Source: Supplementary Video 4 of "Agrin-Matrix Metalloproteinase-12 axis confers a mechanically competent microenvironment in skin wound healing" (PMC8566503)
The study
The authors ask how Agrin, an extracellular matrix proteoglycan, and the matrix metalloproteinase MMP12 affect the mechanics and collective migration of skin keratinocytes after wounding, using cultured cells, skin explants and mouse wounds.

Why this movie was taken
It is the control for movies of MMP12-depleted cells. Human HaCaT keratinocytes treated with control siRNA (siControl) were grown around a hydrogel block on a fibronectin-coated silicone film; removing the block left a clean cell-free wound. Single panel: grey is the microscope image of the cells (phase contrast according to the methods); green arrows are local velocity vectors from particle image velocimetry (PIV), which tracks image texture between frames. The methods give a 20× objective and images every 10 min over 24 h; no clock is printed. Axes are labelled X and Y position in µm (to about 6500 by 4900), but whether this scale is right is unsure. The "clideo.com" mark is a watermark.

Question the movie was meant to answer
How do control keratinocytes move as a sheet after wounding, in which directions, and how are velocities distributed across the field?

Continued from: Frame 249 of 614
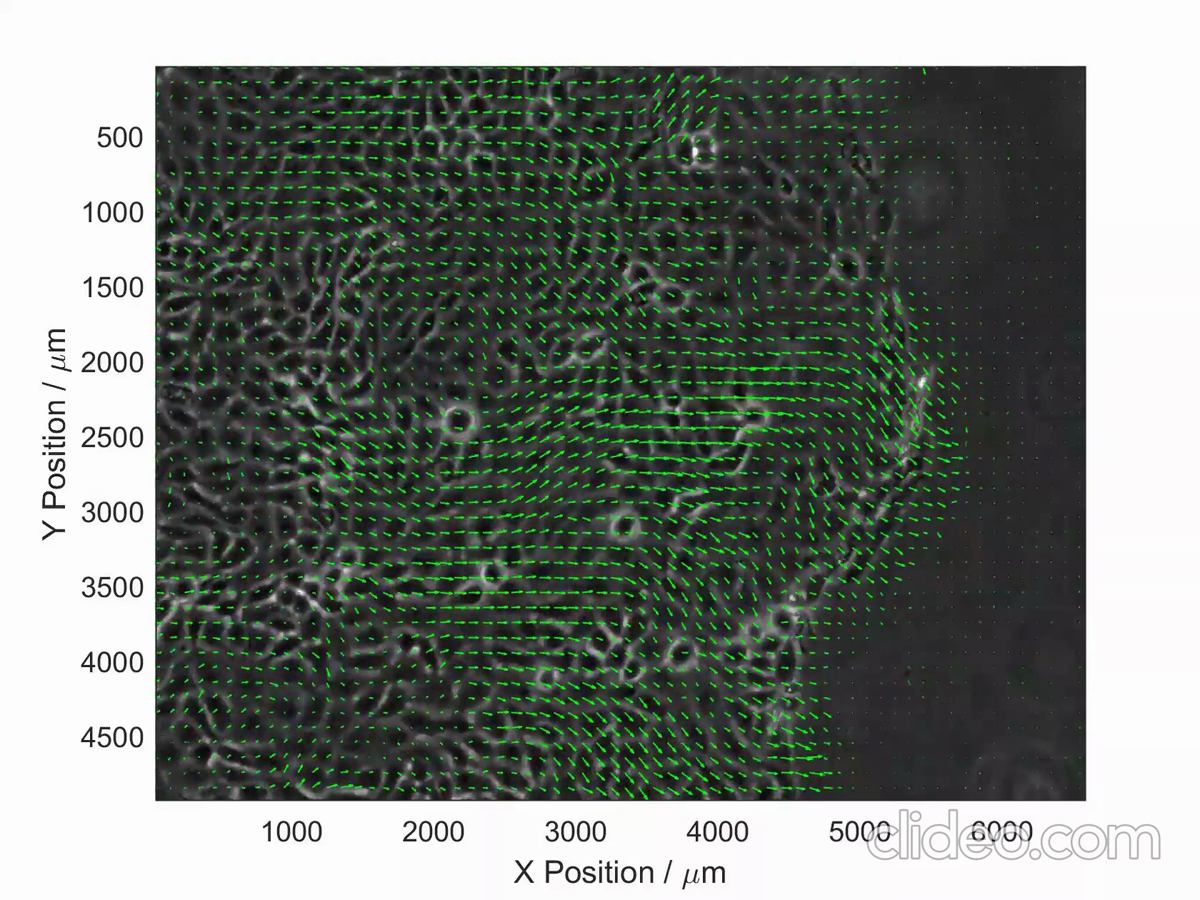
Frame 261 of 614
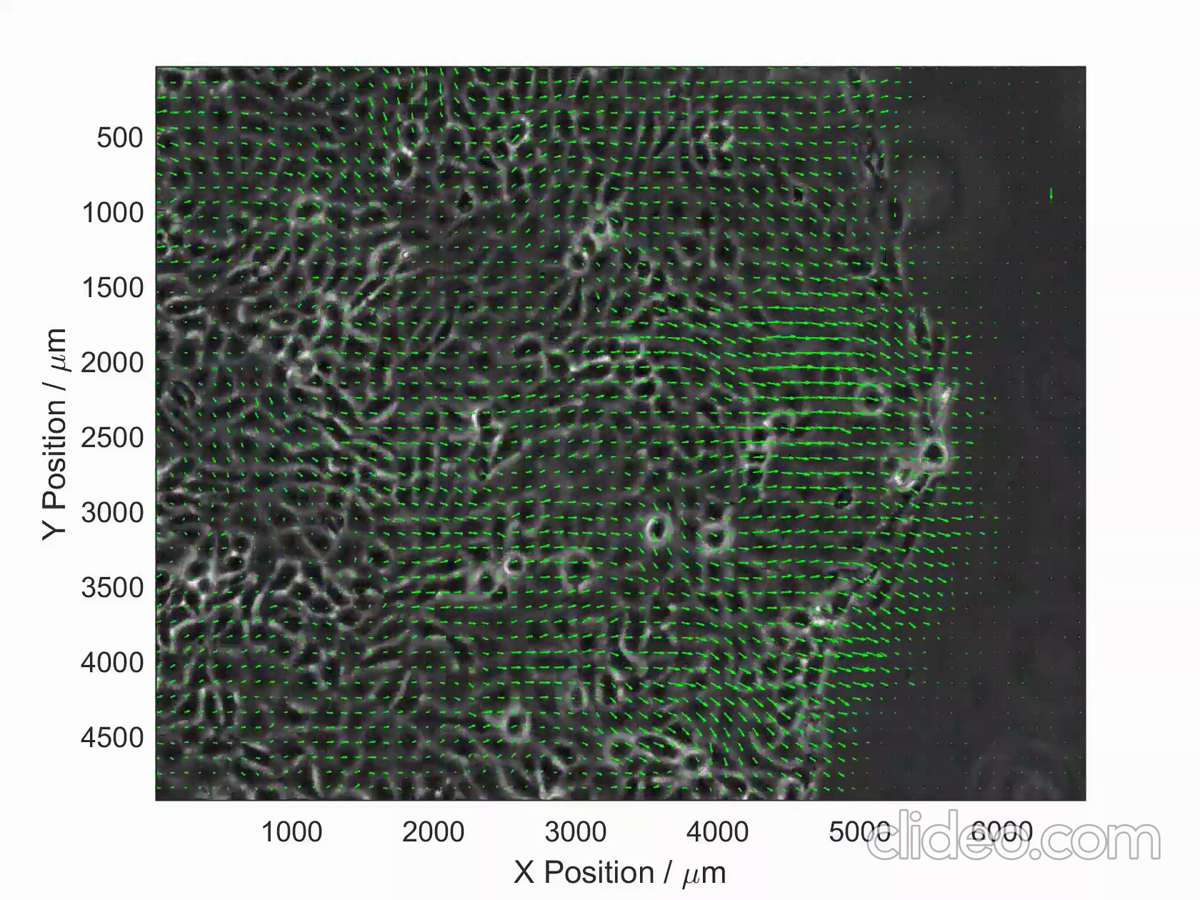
The keratinocytes pass their fast flow forward from deep followers to cells just behind the middle front. The long stream slows at its rear but stays strong near the edge, where vectors point straight into the gap. Cells beside the notch, which had moved along the margin, also turn outward, while the oblique stream in the lower sheet weakens. A forward-travelling wave of crawling could explain this, with crowded followers prompting those ahead, but ERK activity and force are not measured. The gain is small: recognisable cells at the middle rim and deeper in the sheet each shift about one cell width, so this stretch neither tears nor clearly compresses.

Several cells divide as they are carried along. The two round neighbours in the upper sheet split almost together into a tight square of four, which then loosens. A round cell deep in the middle holds its shape, then gives way to two adjacent elongated bodies, probably its daughters. Other cells round up within the middle rim, apparently without opening it.

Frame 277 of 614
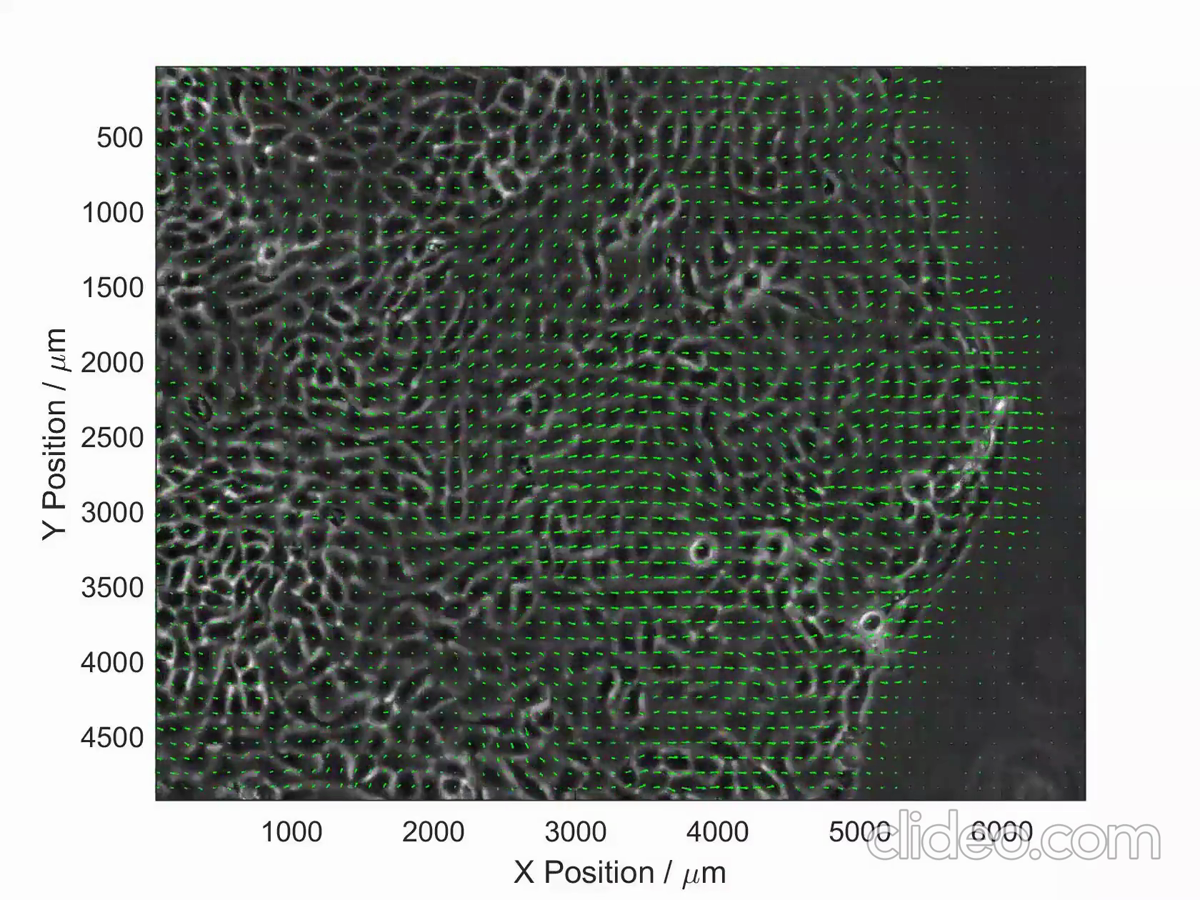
The keratinocytes complete another surge as the fast zone reaches the middle edge and widens. Gap-directed flow first strengthens just behind the leading bulge, then at the rim, and then also runs long through the middle and upper followers. The zone moved forward much faster than any cell, which supports a forward-travelling wave, although the late speeding-up of followers shows it is not the whole story. In migrating strips of another cultured epithelium, velocity waves instead run back from the front [PMC5990758]. Leaders may pull on rows behind, or both may respond to a shared signal, but force and ERK are not measured. Vectors shorten at the end without a matching drop in cell movement.

The middle rim gains nearly two cell widths. Two round cells well behind it are carried almost as far, so leaders and followers stay coupled with only slight stretch. Lower cells give up their oblique heading and turn straight toward the gap; the notch advances but persists. Cells at the far rear remain compact and move only about half a cell width.

At the notch, an edge cell rounds up, probably for mitosis, though dying is possible; it moves forward with its neighbours and the margin stays closed. The rounded cells in the middle rim flatten, and a close pair lies just behind it at the end, without clear parentage.

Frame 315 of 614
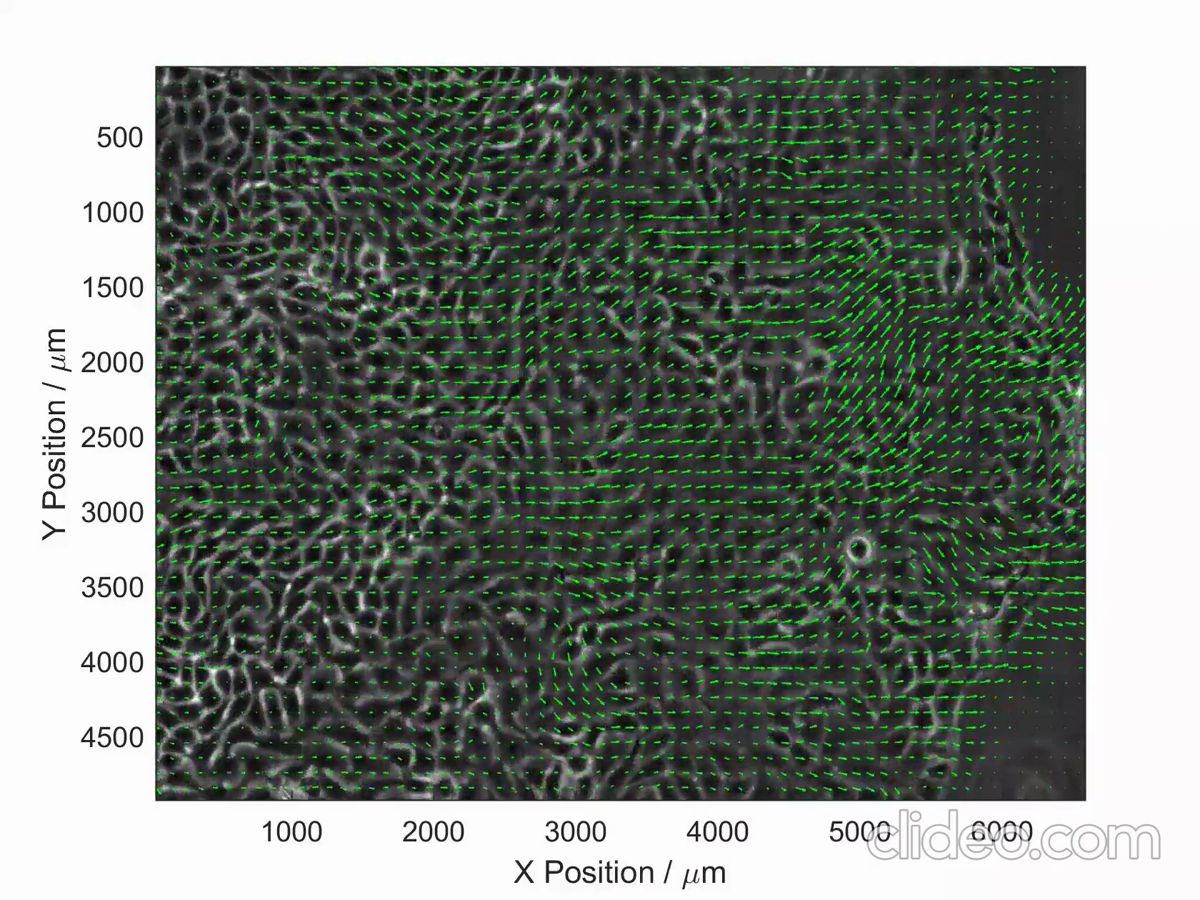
The keratinocytes keep advancing, but the followers now split their headings instead of all pointing straight into the gap. Flow first concentrates behind the middle front and notch, fades across the centre while staying strong near the notch, then reappears as a small patch moving along the wound. It grows into a broad oblique stream toward the upper front, while cells nearer the notch show mixed headings. Local steering by neighbours could produce this, although smooth texture there makes the longest vectors less certain.

The lower edge and notch gain somewhat over three cell widths, slightly more than the middle tip, which now reaches the edge of view. A round follower travels almost as far as that tip, so rows remain coupled. Rear cells keep creeping outward, covering less than two cell widths, so the sheet is still being drawn out from front to rear.

The round notch cell becomes two adjacent bodies, favouring my mitosis reading over death, and a round follower does the same. These probable divisions supply cells without opening the margin.

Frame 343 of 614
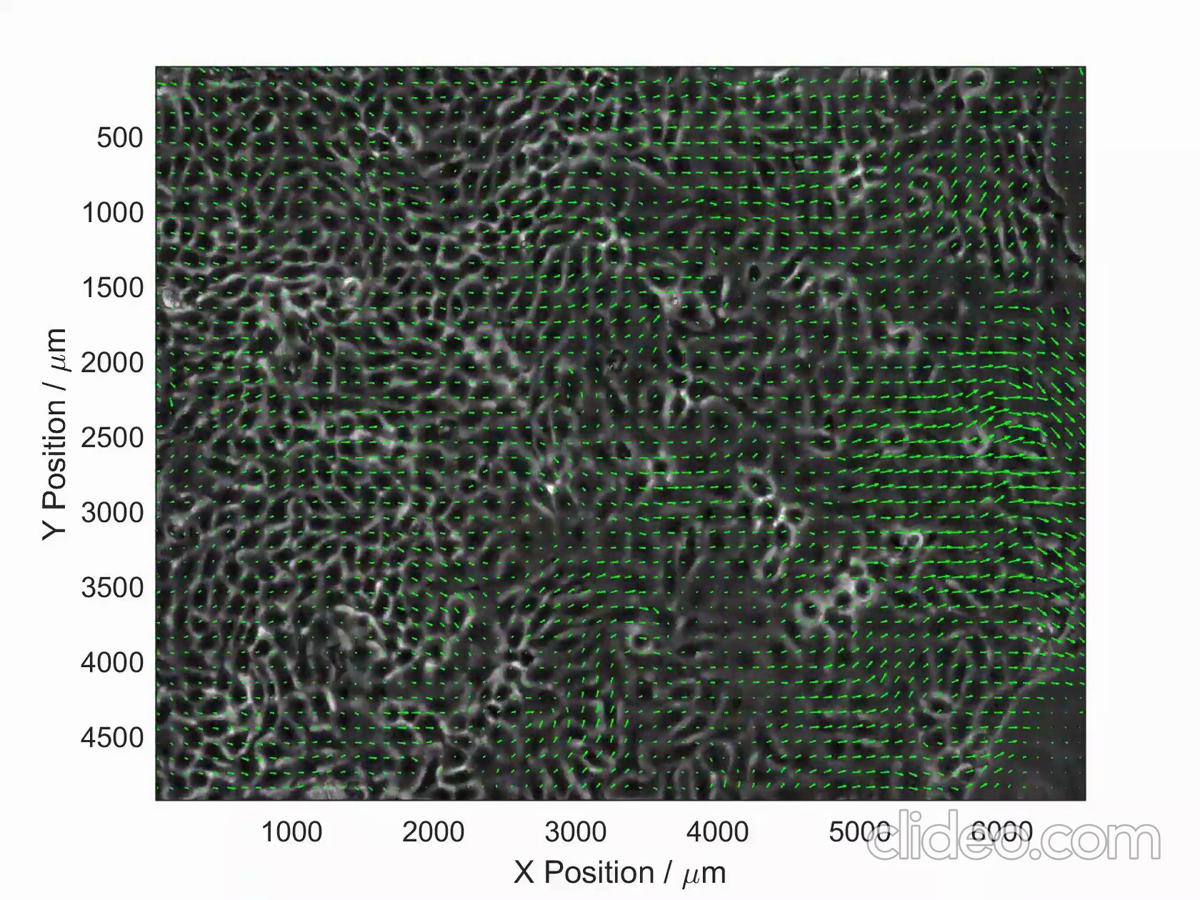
The keratinocytes move their fast flow around behind the front instead of surging everywhere at once. The oblique stream fades, and a brief burst near the notch is followed by a strong stream in the upper front rows, angled between gap-directed and edge-parallel. That too weakens as the middle and lower followers regain a broad, mostly gap-directed flow. This relay fits local steering and intermittent crawling better than one sheet-wide pulse, though force and signalling remain unmeasured.

The upper edge and notch each gain roughly two to three cell widths, and a round follower between them travels almost as far, so rows stay coupled. The middle tip has left the view. Farther back, a lower patch turns along the wound while most rear cells crawl slowly and compact texture extends forward.

Small chains of rounded cells appear among flatter followers, without opening a gap. One round cell in a chain gives way to two adjacent bodies, so clustered divisions are likely. The tracked round cell fares differently: after staying round for a long time it shrinks to a bright ball and then breaks into granular fragments, so it probably dies, perhaps after a failed mitosis.

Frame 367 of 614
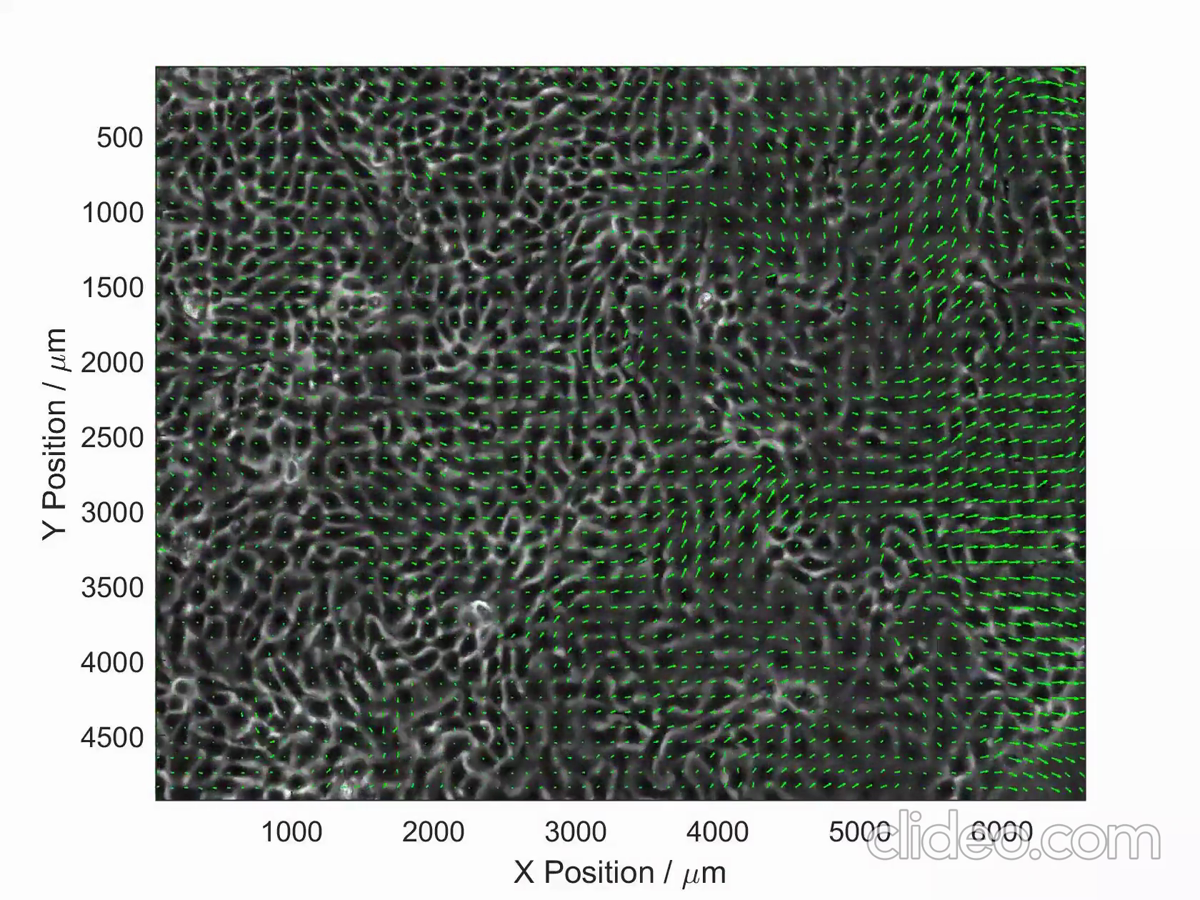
The keratinocytes carry the last visible stretch of front out of view, but the rows nearest it drive most of this advance. Flow spreads toward the lower edge, eases, then returns as a broad, mostly gap-directed stream as cells cover the remaining bare corner. This is not wound closure, because no opposing edge is seen, and leaders can no longer be compared with followers.

Meanwhile an oblique patch of motion forms in the lower rear and appears progressively closer to the gap, outpacing the cells themselves: the nearby chains of rounded cells shift only about one or two cell widths. Movement thus seems to pass from group to group, probably by contact-mediated steering or tension, though ERK and force are unmeasured. The upper rows again stream obliquely.

The bodies in the middle chain multiply from about four to about six before flattening into close-packed cells, so clustered division is likelier than clustered death. A small bright body in the upper middle persists; it may be a dying cell. Compact cells extend about five cell widths farther forward while the cells themselves move one or so, so the packing spreads mainly by local change, probably proliferation.

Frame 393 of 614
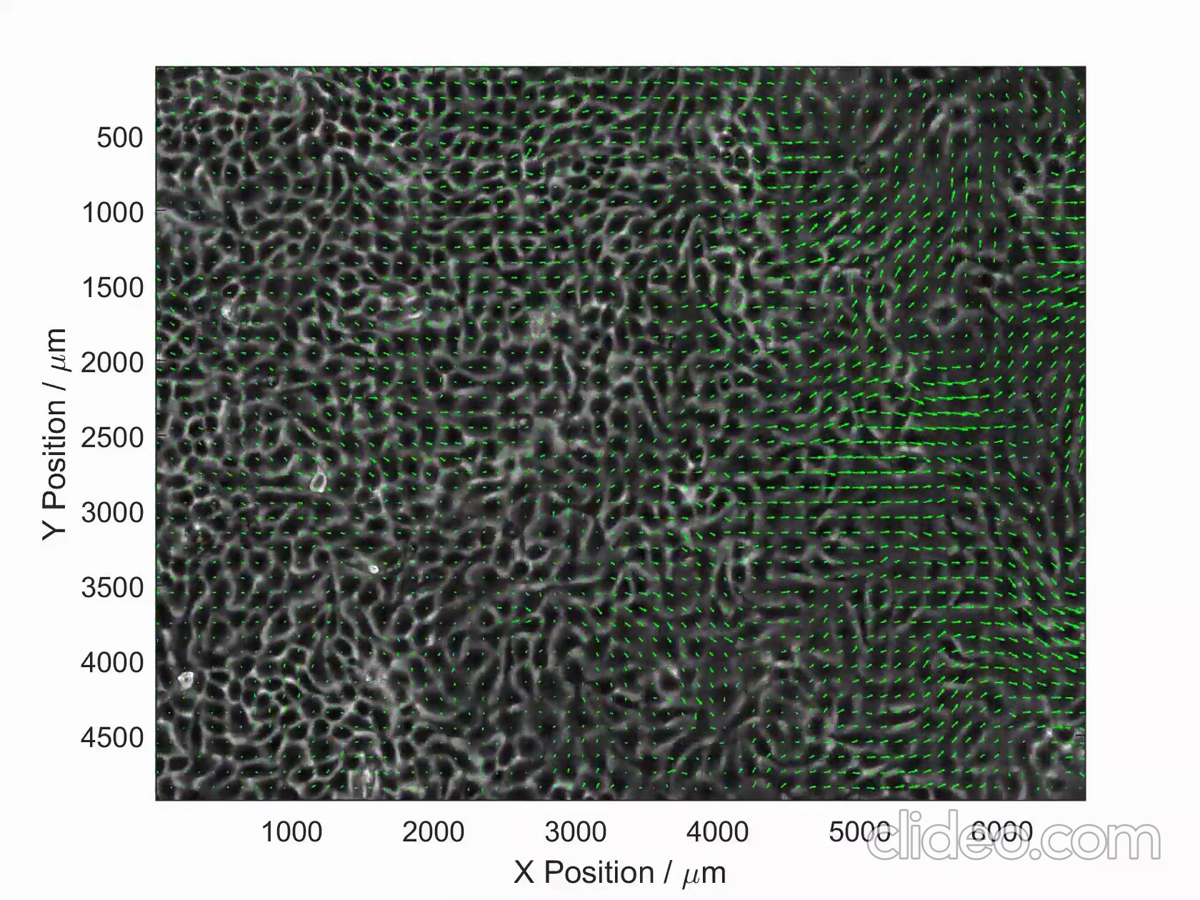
The keratinocytes settle into a slower, denser sheet in which groups change heading more than cells gain ground. Forward rows first turn along the former wound edge as much of the middle slows; an oblique upper stream then builds, and finally the middle followers resume straight, gap-directed flow. Lower forward rows weaken and recover. This fits the earlier relay of local steering, yet recognisable rounded cells move only about one cell width or less.

Compact cells spread three to four cell widths forward, farther than the cells themselves, while the rear creeps by less than one width. Countable cell bodies over the rear and middle rise by about 7%, although cells ahead still move faster than those behind and so draw the sheet out. The packing therefore comes mainly from local increase, probably division, not from followers piling up behind slower cells. It may be a step toward jamming: in another epithelial line, division raises cell number, which jams and slows migration [PMC5990758].

Several round cells appear among flatter followers and soon lose that shape, suggesting mitotic rounding. The upper-middle bright body gives way to an ordinary-looking oval cell, weakening my death reading. Small bright bodies in the crowded rear could be extruding or dying cells, or debris.

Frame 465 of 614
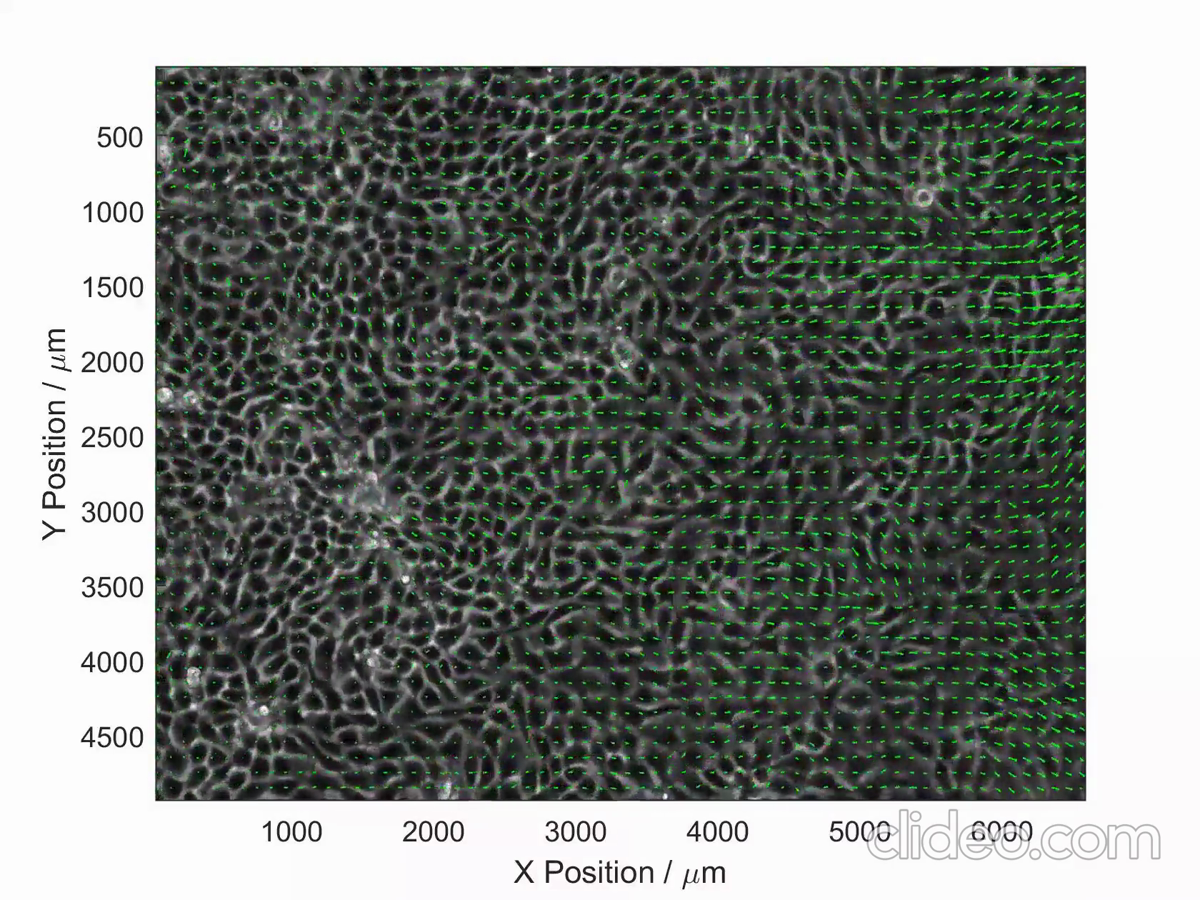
The keratinocytes pack further, and the crowded rear now seems to be losing cells. In the lower-middle rear, bright bodies multiply and gather into a cluster, and neighbours become elongated and point toward it in a rosette. The patch around it draws inward by roughly 15% in area while the sheet as a whole does not. The cluster later looks flatter and more diffuse, while the sheet stays closed. In other epithelia, a contracting actomyosin ring squeezes out dying or crowded cells without breaking the barrier [PMC8860846], so extrusion is probable here. Local piling-up or early stratification could look similar. This weakens the debris reading for these bodies, which shift only one to two cell widths.

Cell bodies increase by about 8% over the rear and middle, while the forward third stays clearly flatter. Forward rows keep a steady pace, travelling about four cell widths, but alter their headings: the upper stream runs obliquely for a long stretch, then turns toward the gap, as cells near the former front run partly along it; flow below is weaker. Packing has therefore slowed the rear far more than the front, without removing the shared direction. One round forward cell may be in mitosis.

